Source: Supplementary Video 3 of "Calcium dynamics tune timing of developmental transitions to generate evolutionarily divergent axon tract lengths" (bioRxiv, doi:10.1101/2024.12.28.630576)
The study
The authors grow brain organoids from human and mouse embryonic stem cells, slice them and place the slices in micropatterned PDMS devices, where axons grow out into a long channel. They compare axon growth and calcium activity between the two species.

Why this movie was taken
It is one of four movies recording axonal calcium activity in the two species at different ages. It shows an axon tract from a human organoid slice (day 82; human embryonic stem cells, H9 unless stated otherwise), with no drug treatment mentioned. Axons express the calcium sensor GCaMP7f (delivered by AAV; brighter when calcium rises). Single panel, single plane, spinning disk microscope, 60x water lens, 37 °C. The false colour appears to run from dark blue/purple (low) to yellow/white (high); no key is given. The paper does not identify the round bright spots. 1 frame per second, printed clock 0 to 300 sec. Scale bar 10 µm.

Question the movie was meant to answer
Does the calcium signal in the axons change over five minutes, and if so where, when and how do different axons compare?

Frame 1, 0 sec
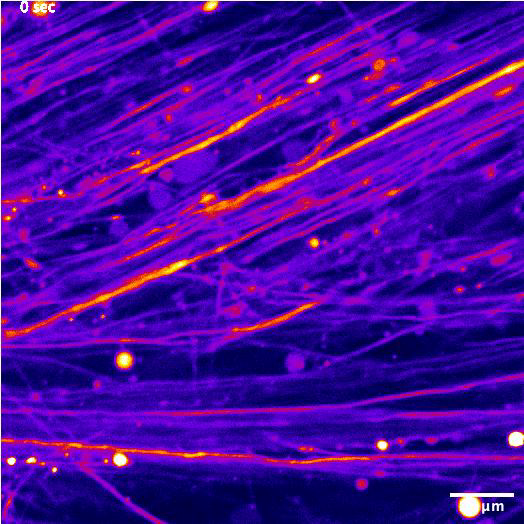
These are axons that neurons in a day-82 human organoid slice have sent out as a tract, running roughly parallel in loose bundles with a few fibres crossing between them. Their cell bodies presumably lie back in the slice, so what we watch here is the conducting cable. In neurons generally, an action potential opens voltage-gated calcium channels as it passes; calcium enters within milliseconds, then pumps, exchangers, ER and mitochondria clear it. GCaMP7f, which brightens on binding calcium, lengthens each event: in boutons of cerebellar granule cells its signal decays in about 0.08 sec after one spike and 0.13 sec after ten (PMC12045362). Sampling once per second can therefore catch spike trains or slow rises, but will miss many single spikes and cannot give conduction direction.

At time zero the axons differ widely: a few shine along tens of micrometres, while most neighbours in the same bundle are dim. That could mean higher calcium, but equally more sensor from uneven AAV delivery, or several axons packed together; only change over time can separate these. Some processes carry short swellings, probably varicosities or passing cargo. The round, very bright bodies, up to about 3 µm across, are unidentified; axonal blebs or debris are possible, so I would not read them as activity. The test now is whether individual axons flash, and whether neighbours do so together.

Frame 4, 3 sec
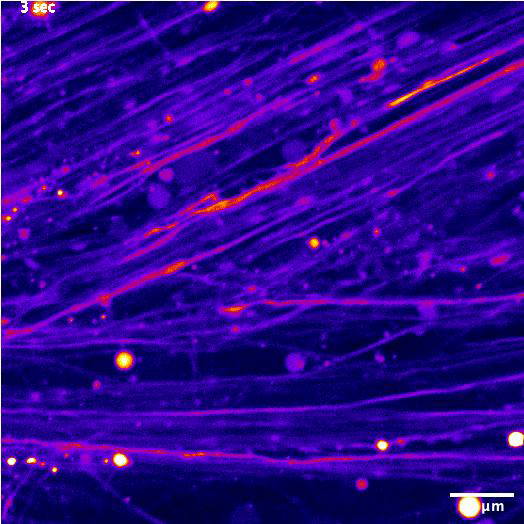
Many axons in the tract are coming down from raised calcium together, so the recording probably opened on the tail of a shared burst from neurons back in the slice. Thin fibres and the brightest bundles fade over the same three seconds, steeply at first, as expected when calcium is cleared and GCaMP7f releases it. Part of the brightness at time zero was therefore activity, not just uneven sensor. Bleaching or a focus shift fits poorly, because most of the round bright bodies hold steady and one short axon stretch in the upper bundle stays bright. A few oval swellings do fade with the axons, so these are probably varicosities sharing the axonal calcium.

One axon does the opposite: near resting level at 2 sec, it is lit at 3 sec along nearly 50 µm, together with a swelling at its visible end. A rise along that whole length within one frame suggests a propagating spike or short burst, and its neighbours stay low, so axons can also fire independently.

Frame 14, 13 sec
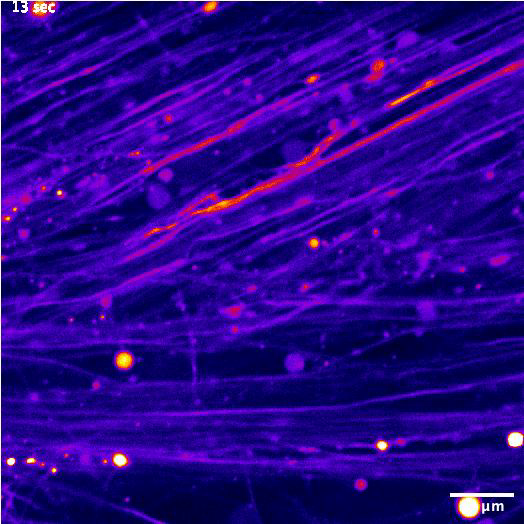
After the shared decay, the tract moves into staggered firing, with single axons or small groups rising at different moments. The axon that lit alone at 3 sec, together with its end swelling, falls back within about two seconds. It lights again along the same length at 8 sec and is dim by 10 sec, so it probably carries repeated short bursts of spikes about five seconds apart. An upper-bundle axon flashes at 4 to 5 sec along about 20 µm, also with a swelling, and is fading a second later. Another, near the tract's upper edge, is raised at 9 to 11 sec. The short upper-bundle stretch, which had faded since 3 sec, climbs again from 10 to 13 sec.

Neighbours stay low during most of these events, which suggests that different neurons in the slice drive them. At 13 sec, however, the long upper-bundle axon, its far swelling and the straight central axon all start to rise together, so several neurons may be starting to fire as a group. Two strongly lit axons have not regained their opening level. The wavier fibres of the central bundle stay bright with modest fluctuations, so dense sensor or sustained calcium both remain possible.

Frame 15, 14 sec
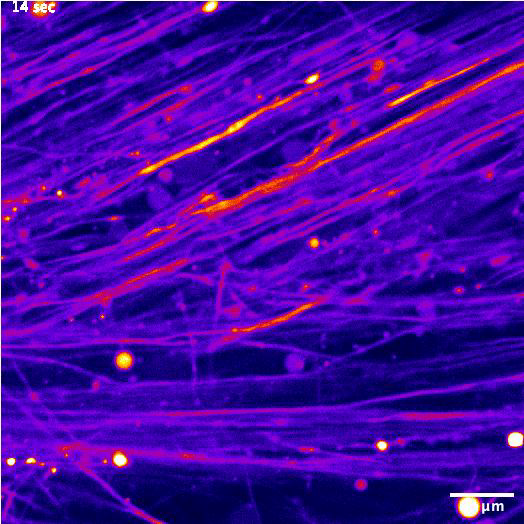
Neurons in the slice have now fired together: calcium rises within one second in axons of nearly every bundle, and in the thin fibres crossing between them. About half of the field brightens in this single step. This looks like a network burst, and it supports the idea that the movie opened on the tail of an earlier one, roughly 14 seconds before. Probably recurrent excitatory synapses recruit many cell bodies at once, and each axon carries its neuron's spikes into the tract; in networks grown from human cerebral organoid cells, blocking non-NMDA glutamate receptors abolishes such bursts (PMC6739638). Spread between axons, through extracellular potassium for instance, is less likely because well-separated bundles rise in the same frame.

The responses are unequal. The long upper-bundle axon, already rising a second earlier, becomes one of the brightest, so its neuron is among the first recruited. A nearly invisible mid-tract axon lights along about 15 µm, while the already bright central bundle gains less. Sensor level, spike number and focus could all contribute. Several oval swellings rise with the axons, but most round bodies hold steady, which argues against an illumination change. One-second sampling cannot rank the axons that rise in the same frame.

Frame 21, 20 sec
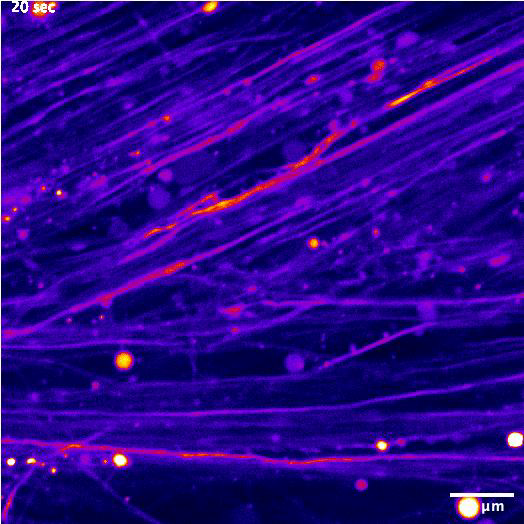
The burst spreads to more axons and peaks at about 15 to 16 sec, then calcium is cleared across the tract until most axons are dim again by 20 sec. The fall takes several seconds, longer than GCaMP7f usually needs after a single spike, so the neurons probably fired trains and their spiking tapered off, though slow calcium clearance could contribute.

Timing differs between axons. The bright upper-bundle axon and the mid-tract axon fade largely from 17 sec. A long axon in the lowest bundle climbs after 14 sec and remains raised at 20 sec while its neighbours have dimmed, suggesting later or longer firing, or slower clearance.

The central bundle separates into two behaviours: a long straight axon drops strongly, so it was active, while a wavier stretch stays bright, consistent with dense sensor or sustained calcium. An oval swelling fades with the upper-bundle axon, supporting a varicosity; most round bodies stay steady, arguing against bleaching.

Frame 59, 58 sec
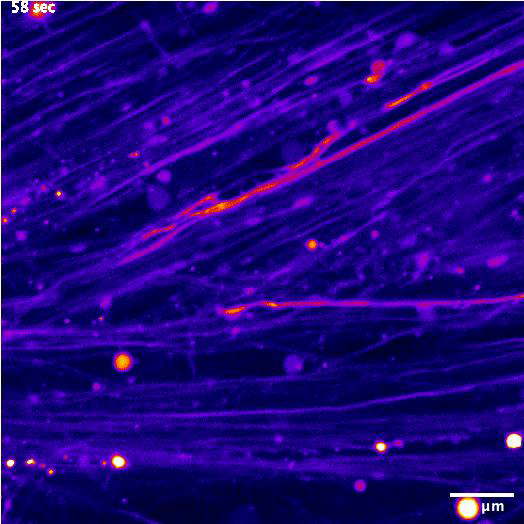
After the burst, the tract returns to separate firing, and no second tract-wide rise occurs up to 58 sec, so a regular 14-second burst rhythm is ruled out.

Axons recover at different rates. The lowest-bundle axon is back at baseline by 26 sec. A thin oblique mid-tract axon does the opposite: it keeps climbing until about 23 sec, when most others have cleared, holds until 27 sec and fades to rest by about 43 sec. That late rise favours continued firing of its neuron over slow calcium clearance alone.

The horizontal axon with the end swelling, the one that fired at 3 and 8 sec, proves to be a repeating discharger. Axon and swelling rise together along about 45 µm at 24, 30, 34 and 38 sec, rest for about twelve seconds, then rise at 52 and 58 sec. The straight central axon gives small transients every 3 to 7 seconds along its length, as if its neuron fires short groups of spikes steadily. Others are slower: an axon at the uppermost corner is lit from about 28 sec, peaks at 31 to 33 sec and fades over ten seconds, and the short upper-bundle stretch brightens at 25, 34 and 53 sec. A fibre below the horizontal axon flashes at 40 to 41 sec. Their different timing shows that individual neurons drive these rises.

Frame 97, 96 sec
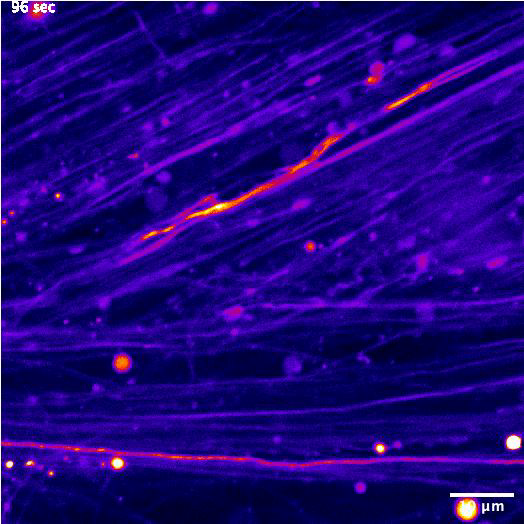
Individual neurons keep firing separately, with no tract-wide burst. By 96 sec a lowest-bundle axon is lit across the whole field, over 80 µm, while its neighbours stay dim. It leaves rest at 92 sec, climbs for three seconds and has held near its peak since 94 sec, so it probably carries a sustained spike train rather than one spike. It follows the same path as the fibre that stayed raised late in the earlier burst.

The horizontal axon with the end swelling keeps discharging, at 58, 60 and 62 sec, again at 66, 69 and 73 sec, and then at 85, 91 and 94 sec. Its neuron therefore fires in runs separated by rests. The straight central axon stays at a steady baseline with small repeated transients, so it shows neither slow clearance nor loss of focus.

The wavy central stretch jumps at 94 sec and peaks at 95 sec, and the nearly collinear short upper-bundle stretch rises from about 92 sec. They may be one axon dipping out of focus between them, although the short stretch rose alone at 65 sec. Dense sensor alone is thus an insufficient explanation: calcium probably rises from a bright baseline. An oval swelling near the upper edge also brightens from 65 to 73 sec, peaking at 69 sec, and its attached fibre rises with it, as expected of a varicosity sharing its axon's calcium.

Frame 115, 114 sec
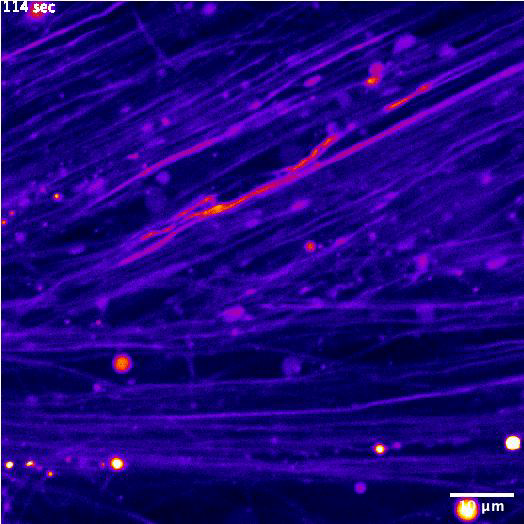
Individual neurons keep sending separate bursts down the tract, with no shared rise. The lowest-bundle axon is near baseline by 99 sec, so its event lasted about seven seconds. The horizontal axon with the end swelling discharges again at 99, 103 and 107 sec, its usual spacing of about four seconds.

The straight central axon, which has been giving only small transients, fires more strongly: calcium is high along about 50 µm at 105 sec, has partly cleared a second later and is near its earlier level by 108 sec. An axon at the tract's uppermost corner lights from 103 sec, holds to about 108 sec and is still raised at 114 sec, probably because its neuron fires longer or it clears calcium more slowly. The long upper-bundle axon, so far active only in the shared bursts, gives a weak rise of its own at 102 to 104 sec.

The short upper-bundle stretch stays bright at 99 sec and brightens again at 108 to 109 sec while the wavy central stretch keeps dimming, which weakens my suggestion that they are one axon. The wavy stretch's gradual loss of signal fits slow clearance after its rise.

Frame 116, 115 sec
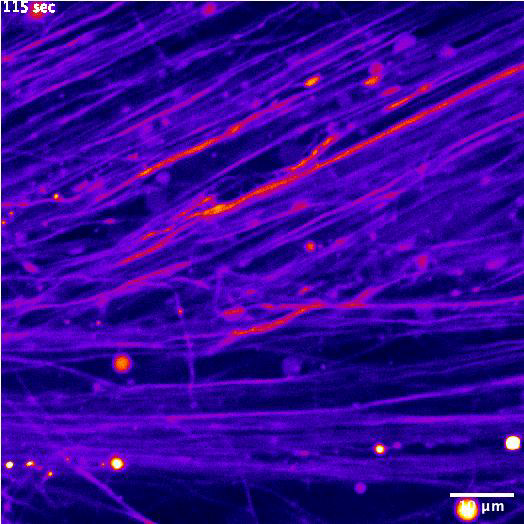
A second network burst begins: within one second calcium rises in axons of nearly every bundle and in the thin fibres crossing between them, about 101 seconds after the rise at 14 sec. Neurons across the slice were probably recruited together again through recurrent excitation. Most round bodies hold steady, which argues against an illumination or focus change.

Many of the same axons respond as before. The long upper-bundle axon is again among the brightest, with the oval swelling near its far end lighting too, and the mid-tract axon, almost invisible a second earlier, is lit along about 15 µm. Such repetition suggests the same neurons are recruited each time. The straight central axon and, probably, the horizontal axon with the end swelling also join, so neurons that fire alone between bursts can still be drawn in. The wavy central stretch and the short upper-bundle stretch gain little from their already bright level, and the lowest bundle rises only modestly so far.

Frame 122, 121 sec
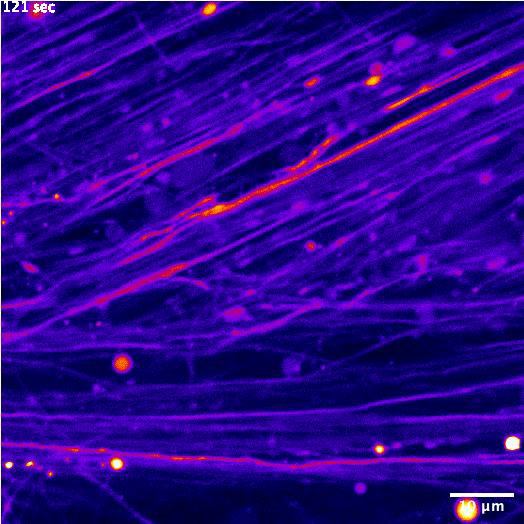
The second burst peaks across the tract at about 116 to 118 sec, then most axons clear calcium until many are dim again at 121 sec, much the same course as the first burst.

The order of axons also largely repeats. The upper-bundle axon peaks at 116 sec and fades early, and the mid-tract axon is mostly down by 121 sec. The lowest-bundle axon, faint at 115 sec, lights across the field by 117 sec, peaks at 118 sec and is still raised at 121 sec, as it was late in the first burst. Each neuron therefore probably has its own characteristic spike train or calcium clearance. The straight central axon departs from this: it brightens again at 119 to 120 sec, to its highest level in this burst, while others fade, suggesting renewed spikes late in the burst.

Some swellings rise and fall with the axons. The oval swelling at the tract's upper edge climbs more slowly, peaking around 119 sec. A faint rounded profile about 6 µm across beside the upper bundle fills over about four seconds, peaks at 118 to 119 sec and is falling by 121 sec; it also filled in the first burst. It may be a larger neuronal compartment that fills and clears slowly, so not every round body is inert.

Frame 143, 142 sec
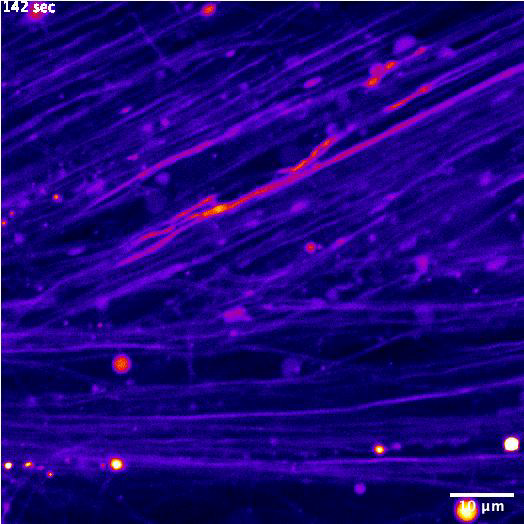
The network burst is over by about 124 sec, and the tract returns to separate firing, with no shared rise. The large rounded profile beside the upper bundle has nearly faded by 124 sec, so it cleared calcium within seconds, and the swelling at the tract's upper edge dims more slowly.

Several axons discharge alone. The horizontal axon with the end swelling rises weakly at 124 to 125 sec and strongly at 129 sec. The thin oblique axon flashes at 128 to 129 sec and a fibre below the horizontal axon at 131 sec. The lower oblique axon fades with the burst by 124 sec, rises again from 134 to 139 sec along tens of micrometres with two peaks, and is dim by 142 sec. The short upper-bundle stretch brightens at 132 to 136 sec. The straight central axon rises again at 124 sec and then returns to small transients every few seconds on a steady baseline. One end of the lowest bundle clears slowly, staying raised to about 140 sec.

One oval swelling in the upper bundle outlasts the burst: already raised during it, it climbs steeply at 122 sec, stays at the top of the display until 132 sec and falls by 135 sec. The thin fibre running through it is raised over the same period but much less, so repeated spikes summing in a varicosity seem likelier than release from local stores alone.

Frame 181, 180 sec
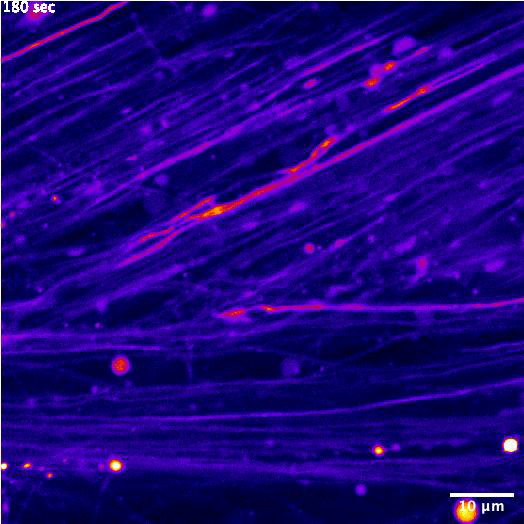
Neurons in the slice are still driving their axons separately, and no tract-wide rise appears, so the network stays in its quiet phase between bursts. The axon at the tract's uppermost corner lights from 175 sec along at least 20 µm and peaks at 179 sec, while nearby fibres stay dim. A rise over four seconds fits a spike train better than one spike. The straight central axon fires strongly at 168 to 169 sec.

The horizontal axon with the end swelling discharges throughout, with clear rises at 143, 151, 155, 159, 162, 173 and 179 sec along nearly 50 µm and smaller ones between, each lasting one or two seconds. The short upper-bundle stretch cycles more slowly, brightening at about 155, 163, 169 and 176 sec from a bright baseline.

Two swellings show what such transients are. The oval swelling at the upper edge is raised at 142 sec, low at 148 to 155 sec, and bright at 161 and 167 sec with a dip between. A smaller one on the upper bundle flashes repeatedly, for instance at 143, 154, 162, 174 and 181 sec. In both, the thin attached fibre brightens and dims in step, so axonal spikes probably drive the calcium and the varicosity only shows it more strongly.

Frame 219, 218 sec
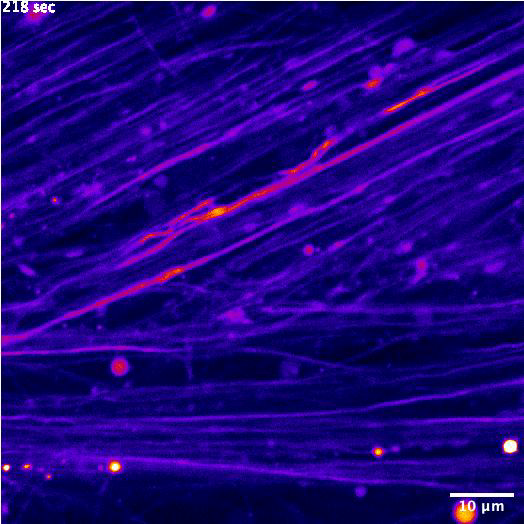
Neurons in the slice mostly keep firing separately, but by 218 sec several axons in different bundles are raised together. A lower oblique axon, at rest at 212 sec, has climbed since 213 sec and is now lit across the whole field with a swelling along it. A fibre below the horizontal axon peaks at 217 sec, and lowest-bundle fibres have brightened modestly. This could be a third network burst starting or a smaller group of neurons recruited together. The timing, about 103 seconds after the second onset, would suit a roughly 100-second cycle, but the tract as a whole has hardly brightened, and the horizontal axon with the end swelling and the uppermost-corner axon stay dim.

Before that, the corner axon is largely dim by 186 sec. A lowest-bundle axon lights across the field, over 80 µm, from 191 sec, dips and rises again at 197 sec and is near baseline by 199 sec; like its event at 96 sec, this lasts about seven seconds and suggests a spike train. The straight central axon fires at 190 to 191 sec. The horizontal axon rests from about 183 to 190 sec, then discharges every three to four seconds to about 209 sec and again at 216 sec. The short upper-bundle stretch brightens at 209 and again at 216 sec.

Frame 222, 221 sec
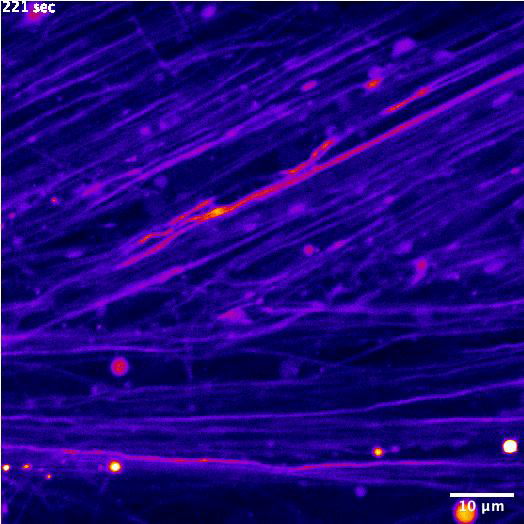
Neurons in the slice fire in a staggered sequence here rather than in the abrupt shared rise seen at 14 and 115 sec, so what I flagged at 218 sec as a possible third burst now looks more like a smaller group of axons active at once. The lower oblique axon, still high with its swelling at 219 sec, clears most of its calcium by 221 sec, and the swelling falls with it, as expected of a varicosity.

The horizontal axon with the end swelling rises weakly at 219 to 220 sec and is already fading at 221 sec, and a thin winding fibre nearby does much the same. Then a lowest-bundle axon, dim at 220 sec, lights across the field, over 80 µm, within one frame, the same fibre path that carried spike trains at 96 and 193 sec.

The straight central axon and several thin upper-tract fibres also become slightly clearer at 221 sec, so a weak or late shared burst beginning now cannot be excluded.

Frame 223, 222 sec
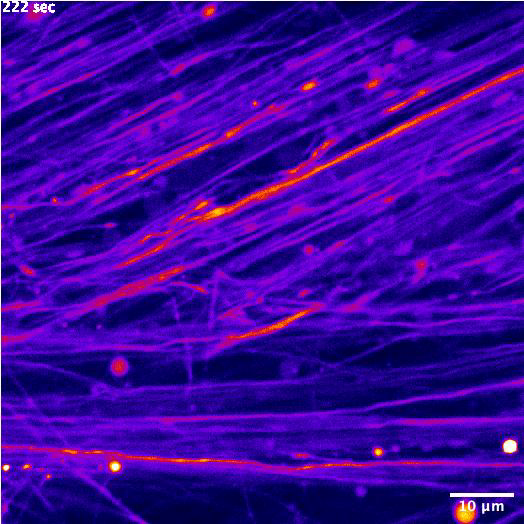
A third network burst has started: within one second calcium rises in axons of nearly every bundle and in the thin crossing fibres. My note at 221 sec read the activity there as only a smaller group firing, but the weak rise in the upper fibres was probably this burst beginning. Onsets near 14, 115 and 222 sec are about 101 and 107 seconds apart, suggesting a slow cycle of quiet recovery and recurrent recruitment back in the slice, though three bursts are few.

The same axons respond strongly again: the long upper-bundle axon with its far swelling, and the mid-tract axon along about 15 µm. The straight central axon also brightens, while most round bodies hold steady, arguing against an illumination change.

One order differs. A lowest-bundle axon was already lit at 221 sec and now brightens further; if it is the fibre that rose late in earlier bursts, firing order is not fixed. Whether the preceding staggered discharges helped trigger the burst cannot be told here.

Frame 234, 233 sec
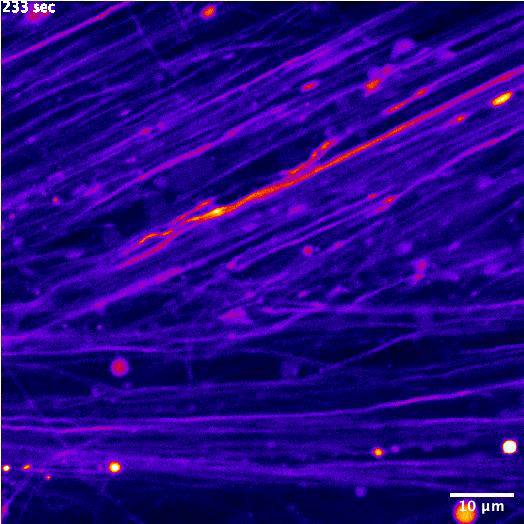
Neurons in the slice fire this third network burst in two waves, which makes it longer than the first two. Calcium peaks across the tract at 223 to 224 sec, falls partway by 227 sec, rises again together to a second, lower peak at about 229 sec, and clears widely by 233 sec, about 11 seconds after the shared rise rather than six. The long upper-bundle, mid-tract and straight central axons all dip at 227 sec and rise again at 228 to 229 sec. So the recurrent network probably re-excites itself before calcium has cleared, rather than the axons merely clearing slowly. The swelling at the far end of the upper-bundle axon falls at 231 to 232 sec, while the large rounded profile beside the bundle fills and fades again, supporting a neuronal compartment.

The lowest-bundle axon, early to rise, peaks at 223 to 224 sec and shows no second wave, so its place in the sequence does change. The uppermost-corner axon climbs until 228 sec and is still raised at 233 sec. The straight central axon dims by 231 sec, then rises again at 233 sec, probably firing once more. A nearby oval swelling is bright at 224 sec, low by 229 sec and brighter still from 231 sec, suggesting repeated transients.

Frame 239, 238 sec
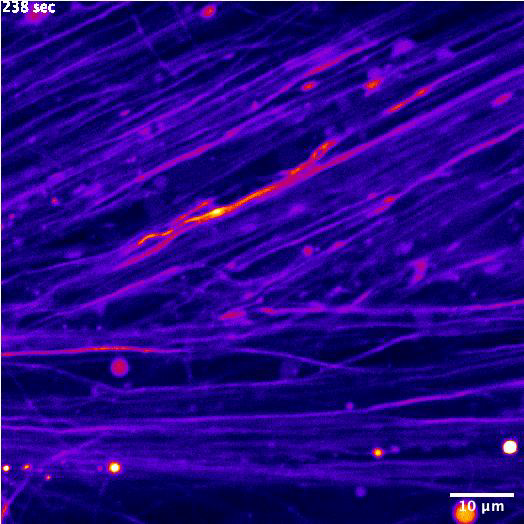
The third network burst has ended, and neurons in the slice are again driving their axons separately. The straight central axon and the uppermost-corner axon clear calcium over about five seconds, so the late rise in the central axon at 233 sec was brief. The oval swelling near the central axon holds its calcium until about 235 sec and then falls by 238 sec, probably another transient ending in a varicosity. The wavy central stretch, by contrast, stays bright.

New discharges appear as these fade. The horizontal axon with the end swelling rises from 234 sec, peaks at 235 sec along nearly 50 µm, is low by 237 sec and rises again at 238 sec, so it probably fires twice about three seconds apart. A separate, roughly horizontal fibre below it climbs from 235 to 238 sec along about 30 µm. This stepwise rise suggests successive spikes summing rather than one spike, while most neighbours stay low. An upper-bundle fibre also lights at 238 sec.

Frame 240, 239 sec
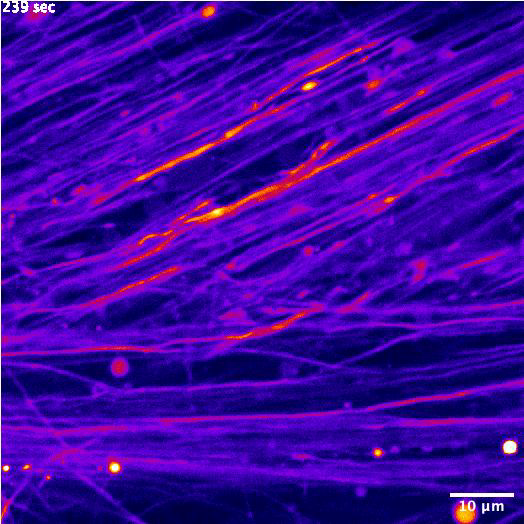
Neurons in the slice fire together again only about 17 seconds after the burst that began near 222 sec: within one second calcium rises in axons of nearly every bundle and in thin crossing fibres. The roughly 100-second cycle I proposed at 222 sec therefore does not hold. Bursts seem able to come in close pairs, perhaps like the opening tail and the burst at 14 sec, so the network can probably recover enough within seconds to be recruited again.

The same axons respond strongly: the long upper-bundle axon with its far swelling, the mid-tract axon along about 15 µm, and the straight central axon. The upper-bundle fibre already lit at 238 sec brightens further and may have been an early participant. By contrast, the horizontal axon with the end swelling and the separate fibre below it, both active just before, barely change in this first second. Their neurons may still be recovering, or may simply join later. Most round bodies hold steady, arguing against an illumination change.

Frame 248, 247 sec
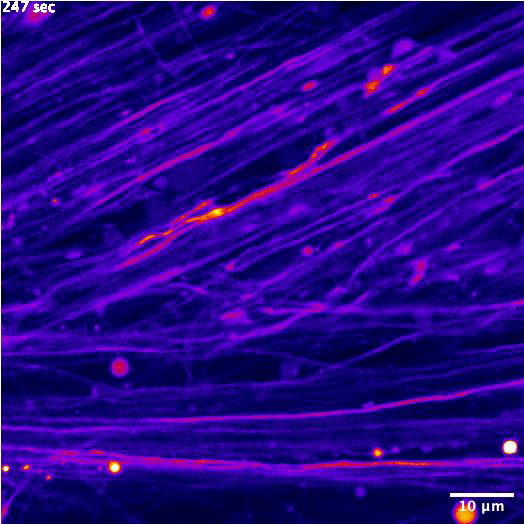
The fourth network burst runs its course in about seven seconds, closer to the first two than to the two-wave third. Calcium peaks across the tract at 240 to 242 sec and is cleared from most axons by 246 to 247 sec. So close to the previous burst, neurons in the slice still drive responses as large as before, which shows that recovery is largely complete within seconds.

The familiar order returns. The long upper-bundle axon peaks at 240 sec and is largely down by 243 sec, while the straight central axon stays high until about 243 sec. A lowest-bundle axon, inconspicuous at 239 sec, lights at 240 sec, peaks near 242 sec and remains raised along much of its length at 247 sec; along the path seen before, its early start at 221 sec was the exception. The horizontal axon with the end swelling, hardly changed at 239 sec, joins strongly at 241 sec and rises again at 245 sec, so it was late rather than unresponsive.

The oval swelling at the far end of the upper-bundle axon stays bright through 244 sec, outlasting its axon, probably because a varicosity clears calcium more slowly. A different small swelling nearby, the one that flashed repeatedly between 143 and 181 sec, lights at 247 sec and its thin fibre rises with it, suggesting a separate discharge of that axon.

